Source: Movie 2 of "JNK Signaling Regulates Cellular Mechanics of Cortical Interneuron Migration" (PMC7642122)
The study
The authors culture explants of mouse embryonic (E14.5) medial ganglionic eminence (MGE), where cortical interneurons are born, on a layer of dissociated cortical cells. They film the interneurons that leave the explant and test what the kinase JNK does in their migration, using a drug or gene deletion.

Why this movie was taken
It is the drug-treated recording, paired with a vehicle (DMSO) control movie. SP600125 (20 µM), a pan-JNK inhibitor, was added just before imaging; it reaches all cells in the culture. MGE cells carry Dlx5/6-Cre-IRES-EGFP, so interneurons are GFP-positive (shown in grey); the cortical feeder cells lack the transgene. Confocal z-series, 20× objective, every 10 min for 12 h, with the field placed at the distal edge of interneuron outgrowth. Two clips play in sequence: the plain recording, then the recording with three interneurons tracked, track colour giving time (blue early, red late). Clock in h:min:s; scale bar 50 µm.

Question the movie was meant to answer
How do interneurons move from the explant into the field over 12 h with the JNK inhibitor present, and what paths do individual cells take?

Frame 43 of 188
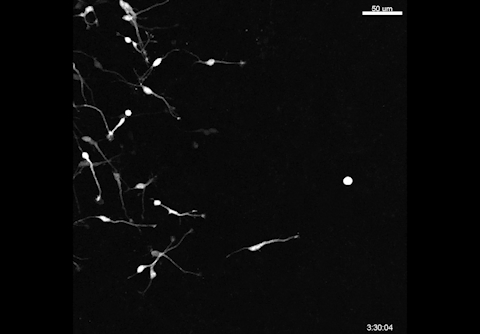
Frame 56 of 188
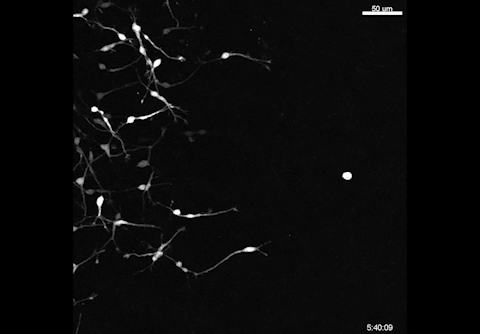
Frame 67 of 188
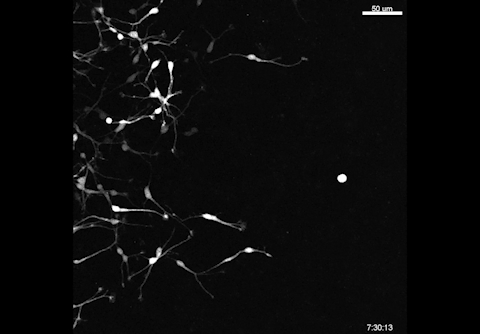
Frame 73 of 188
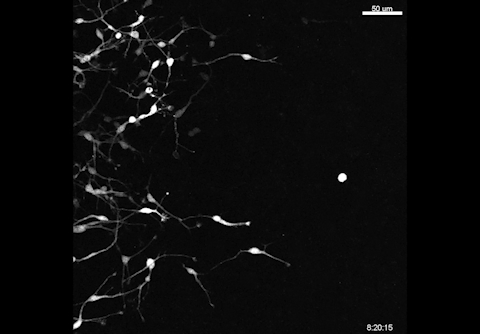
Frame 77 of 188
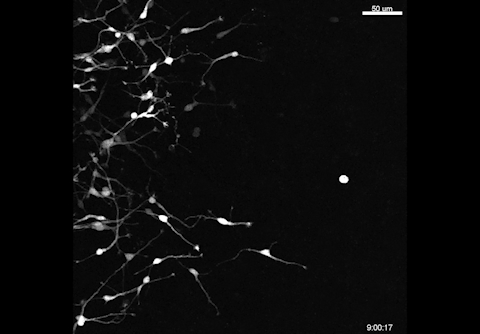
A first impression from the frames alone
The pioneer's long stall coincides with apparent contact between its rear process and a follower's leading process. Seen: by 4:40 the pioneer's rear process ends at or over the front process of a cell coming up behind. The line between them looks continuous until about 7:00. In this period the pioneer's nucleus hardly advances and its front is short. By 8:20 the follower's process points away and the two look separate, while the pioneer's front has lengthened outward. The notes explained the stall only as competition between the pioneer's own two ends. Inference: contact may stabilise the rear process, tethering the pioneer or holding its polarity open, and release may let the front win; the follower's deflection would fit contact repulsion. The overlap may be only a projection effect, and one event cannot show cause.

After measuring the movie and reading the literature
Neuron's stall began before its follower touched it
In one cell, a drug-treated migrating neuron stopped almost four hours before its rear arm visibly reached a neighbour and began regrowing its front about an hour before the two visibly separated, so the contact did not start the stall, although it may have prolonged it.

What is missing comes first. The movie is a flattened z-series, feeder cells are unlabelled, and no many-cell score of contact against stalling could be made. The one count I could run, in 3 cells of this field, came out in the direction of the contact idea: outward progress was lower during overlap in 3 of 3. Overlap also grows with time and crowding, so the count cannot show cause.

A migrating interneuron usually has one dominant leading process. The isolated cell in the lower field keeps two opposed ends and for most of the recording does not travel. The first reader proposed that contact with a follower held it and that separation freed it.

The overlap is real in the projection. By 5:20 the rear tip has run onto the follower's front process; it stays parked from 5:50 to 6:50 while the nucleus does not advance and the front is only 16-24 µm long.

In this one cell the order of events is wrong for contact as the start. The nucleus had been parked since 0:50, nearly four hours earlier. The cell had already swung from front to rear and back with no labelled neighbour in reach, and the second swing made the rear dominant at 4:17, before the processes met. The front began to regrow at 7:10-7:20, while a line still joined the cells until 8:10; the gap is seen at 8:20. That is one of the reader's own refutations. A caveat: the pioneer's tip beyond the crossing vanishes at 7:00-7:10, which could be a hidden release.

Other cells are mixed. The upper pioneer was slow for two hours with no overlap detected and later advanced as its rear overlapped a dim process. The middle cell advanced with partial overlap, slipped back during continuous overlap, and did not advance once free. One brief control event is confounded by a crossing at the front.

What survives is weaker. The rear-dominant phase with contact lasted 220 min against 92 min without, and the rear straightened between a parked tip and a parked nucleus. Contact may have prolonged an existing state; I give that about 25%. Adhesion and tension are inferred, not tested.

The source paper does not report the event in the passages and figures seen; it ended tracks after 60 min of immobility. It does show longer pauses and rearward centrosomes and cilia under the drug. Polarity reversals, and slow gliding with long contacts, are known in MGE cells. I judge this a new case of a known kind.

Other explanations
1. Contact prolongs, but does not start, the rear-dominant state (about 25%). For: 220 vs 92 min, tip parked 1 h at the follower's branch point, straightening, both somata still, tip lost at 7:00-7:10 just before the front regrows, 3 of 3 cells make less outward progress during overlap. Against: one phase of each kind; anchorage could be to feeder cells; the middle cell did not advance after release; two cells had periods of advance during overlap; overlap is confounded by time and crowding.
2. Contact starts the stall and visible separation releases it (about 5%). For: a check direction. Against: stall, front loss and rear growth precede overlap, and regrowth precedes the gap by 60-70 min.
3. Contact repulsion turns the follower and repolarises the pioneer (about 10%; compatible with 1). For: new follower branch 6:40-6:50, then pioneer tip loss. Against: tips slid past each other at 4:50 and overlap lasted hours; the follower already had a downward branch at 4:20-5:40.
4. Projection without apposition: cannot be excluded; it would leave the intrinsic account. The parked tip makes chance crossing less likely (inference).
5. Drift, focus, bleaching, duplicates: rejected; lengths are within-cell, and one duplicate frame is accounted for.

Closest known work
Nearest: PMC4522564 (opened passages): MGE cells reverse polarity; loss of cadherin function makes reversals frequent; on laminin, long-lasting MGE-MGE contacts accompany slow movement with small forward-backward gliding, and contacts influence trajectories. Left as new: only the timing of one rear-to-front overlap against one cell's stall and front regrowth, under JNK inhibition.
PMC11412908 (opened passages): control MGE cells in co-culture show frequent brief polarity reversals, active PAK3 frequent long ones. Differs: PAK3, no contact timing in the passages read.
PMC7642122 (opened; source): same cells and drug; longer pauses, rearward centrosome and cilium. Differs: no contacts or process alternation.
PMC5847171 (opened passages): intrinsic control of interneuron pausing. Differs: no contact timing found.
PMC9642031 (opened passages): MGE interneurons make plenty of short-term contacts outside explants. Differs: not timed against stalls in what I read.
PMC4398973, PMC5988567 (not opened; abstracts): contact inhibition of locomotion in other cell types.
PMC7523180, PMC3236753 (opened passages): nothing on this event.

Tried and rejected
Automatic rear-tip tracking through the overlap: cells merge from 5:10, so tips were hand-read for 4:40-8:20. Front/rear index after about 9:00 is contaminated by followers and not used. Round bright object as drift marker: it wanders. My earlier statement that the upper pioneer stalled contact-free for 0:00-5:10 was too wide: it overlaps neighbours at about 2:40-3:20, so it is narrowed to about 0:10-2:20. My earlier use of the middle cell as a plain counterexample was also too strong: it advanced with partial overlap, then slipped back during continuous overlap. Control cell at frames 31-40 as a contact-free stall: its rear points at a dim object, so not counted. Systematic contact scoring in the control: too crowded in projection, not attempted. Movies 3, 4 and 6-10 not opened.

